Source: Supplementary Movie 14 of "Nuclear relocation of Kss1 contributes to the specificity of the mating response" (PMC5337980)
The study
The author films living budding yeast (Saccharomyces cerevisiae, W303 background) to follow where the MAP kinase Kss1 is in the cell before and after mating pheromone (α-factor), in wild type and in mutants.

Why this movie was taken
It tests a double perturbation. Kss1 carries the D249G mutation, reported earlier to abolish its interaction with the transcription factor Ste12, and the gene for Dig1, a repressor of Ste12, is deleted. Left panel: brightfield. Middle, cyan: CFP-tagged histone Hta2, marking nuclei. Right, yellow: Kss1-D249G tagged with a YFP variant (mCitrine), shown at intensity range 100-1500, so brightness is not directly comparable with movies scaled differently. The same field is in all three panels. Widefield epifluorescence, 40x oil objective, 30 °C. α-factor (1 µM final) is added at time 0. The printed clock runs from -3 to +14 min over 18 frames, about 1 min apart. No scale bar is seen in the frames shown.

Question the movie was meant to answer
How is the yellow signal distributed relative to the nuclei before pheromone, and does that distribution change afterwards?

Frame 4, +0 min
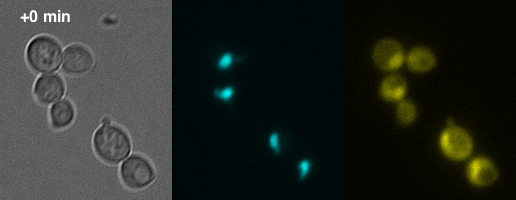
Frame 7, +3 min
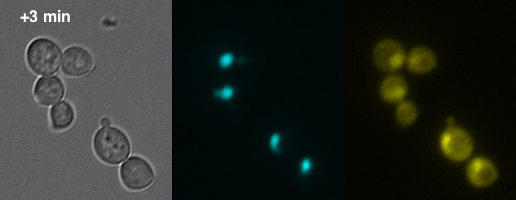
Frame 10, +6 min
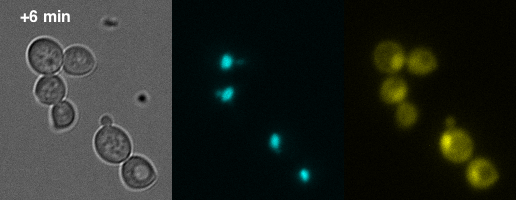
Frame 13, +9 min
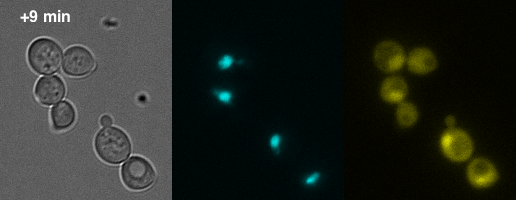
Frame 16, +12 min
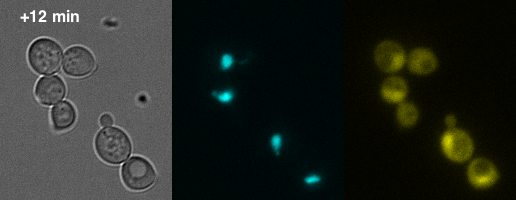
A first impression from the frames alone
Kss1-D249G keeps its nuclear excess through 14 min of α-factor in dig1∆. Seen: the brightest Kss1-D249G stays over, and moves with, the Hta2-marked nuclei from before pheromone to +14 min, with only a slight decline. From the earlier notes: wild type, and D249G with Dig1 present, lose about a third of nuclear contrast within 3-5 min, including budded wild-type cells. Inference: poor release goes with loss of Dig1. This is the opposite of a simple tether model, in which removing the Ste12 contact and Dig1 should leave little to retain. Dig2, another nuclear partner, or excess kinase could hold the pool. The unbudded lowest cell, probably in G1 and so the one most expected to respond, shows no clear release either, though its vacuole makes it harder to read.

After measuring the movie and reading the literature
Mutant yeast kinase keeps its modest nuclear excess
In yeast carrying a Kss1 mutant reported not to bind Ste12 and also lacking Dig1, the kinase stays about twice as bright in the nucleus after mating pheromone, most likely because it starts near the low level that other cells fall to, a result the source paper already plots and states.

What could not be tested comes first: there is no pathway reporter, free YFP or dig2∆ strain, and no second movie of this genotype. The persistence is seen; its cause is inferred.

Kss1 is a yeast MAP kinase enriched in the nucleus until mating pheromone arrives. The movie weakens two presumed anchors: Ste12 contact (D249G) and Dig1 (deleted).

The observation holds. In 4 of 4 nuclei the nuclear/cytoplasmic ratio stays near two: 2.22 before, 2.17 at +3 to +5 min, 2.12 at the end. None of the 4 drops by more than 15% early, against 5 of 5 in wild type and 9 of 10 in D249G with Dig1. Post/pre is 0.96, interval 0.82-1.13, so a small loss is possible; 3 of 4 nuclei end lower. The yellow maximum follows the histone better than shuffled positions in 4 of 4. Down-weighting the vacuole changes nothing.

The interpretation is partly right. Poor release goes with Dig1 loss, although dig1∆ alone still loses a real 10% (P=0.003). But it does not oppose a tether model. All 4 nuclei start inside the range wild-type nuclei reach after release, and none inside the wild-type starting range. The first reader compared changes without comparing starting levels. Two measurements cut the other way. The start is not significantly below D249G in these movies (P=0.076); only the paper's larger sample shows that. And it stays above dig1∆ste12∆ (P=0.02), so some anchor may remain.

The source paper states the result: basal enrichment is "further decreased, resulting in an almost complete absence of relocation". Fig. 3d plots 218 cells of this genotype, starting near 2.1, drifting to about 1.9 and merging with D249G after release. Supplementary Fig. 3 gives constitutive-promoter controls and a flat, low 7m3 docking mutant; pADH wild type also releases less, so abundance may contribute. Nothing of the observation is new.

Why a two-fold residue persists is open. The author ascribes the wild-type residue to Kss1's transcriptional role and gives Dig2 a weaker role. As a lead only: the ratio after pheromone is the same in D249G (10 cells) and D249G dig1∆ (4 cells), 1.01-fold, despite about seven-fold more cytoplasmic signal, and across 44 cells it does not fall with abundance. A scarce anchor should saturate. Genotype and abundance are confounded, exposure is assumed equal, and there is one field per strain, so I give this 25%.

The nearest other paper opened, PMC2219999, proposes Dig1 and Dig2 as tethers for Fus3, not Kss1. Verdict: real, ordinary, already published.

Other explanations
1. Active retention after Dig1 loss (Dig2, another partner): 10-15%. For: Hta2-centred excess persists and moves with nuclei; above dig1∆ste12∆. Against: not higher than WT or D249G after release; author states Dig2 is less expressed with a much weaker phenotype. No dig2∆ image found; untested. 
2. Excess kinase outruns release: about 10% as main cause. For: M14 is the brightest of the six strains measured (cytoplasm 341 counts post; dig1∆ 154, D249G 47). Against: pADH strains at similar expression still lose enrichment and relocate less without Dig1/Ste12; but pADH WT itself also releases less, which favours this rival somewhat, and no pADH D249G exists. 
3. These cells did not receive or respond to pheromone: about 10%. No reporter, 14 min only; buds persist. Against: 218 cells behave alike, with at least three replicates per mutant stated. A signalling defect of the genotype is not tested. 
4. Widefield/vacuole geometry or CFP bleed. Bleed unlikely: nuclear excess 436 counts vs 49 in dig1∆ste12∆ with the same Hta2-CFP (equal exposure assumed). Geometry may contribute to the residual, but does not explain the missing step.

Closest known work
PMC5337980 (opened, source): same strain, assay and result, in text and Fig. 3d, with the anchor model. Nothing of the observation is left as new. PMC2219999 (opened passages): pheromone-induced Fus3-GFP nuclear accumulation depends on Dig1 and Dig2 as proposed tethers; same logic, different kinase, opposite direction. The source paper reports not detecting early Fus3 accumulation. PMC12187013 (search summary only): Ste12 and gene expression, not Kss1 localisation. Four searches gave no other Kss1-D249G imaging.

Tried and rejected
Saturation, repeated frames: none. Bleaching: cell mean falls about 3-14% over the movie; N/C is a within-frame ratio. Vacuole: brighter-half cytoplasm gives the same result. Insensitive measure: rejected by the steps in WT and D249G. CFP bleed: bounded. 'Opposite of a tether model': rejected, the start is already low. 'Clearest in the two mothers': early/pre 0.89, 0.99 vs 0.93, 1.09, no useful difference. Within-strain test of saturation: no strain shows N/C falling with abundance, but n is 4-10 and the M14 correlation (0.80, P=0.2) is uninformative. Pheromone receipt: could not be tested.

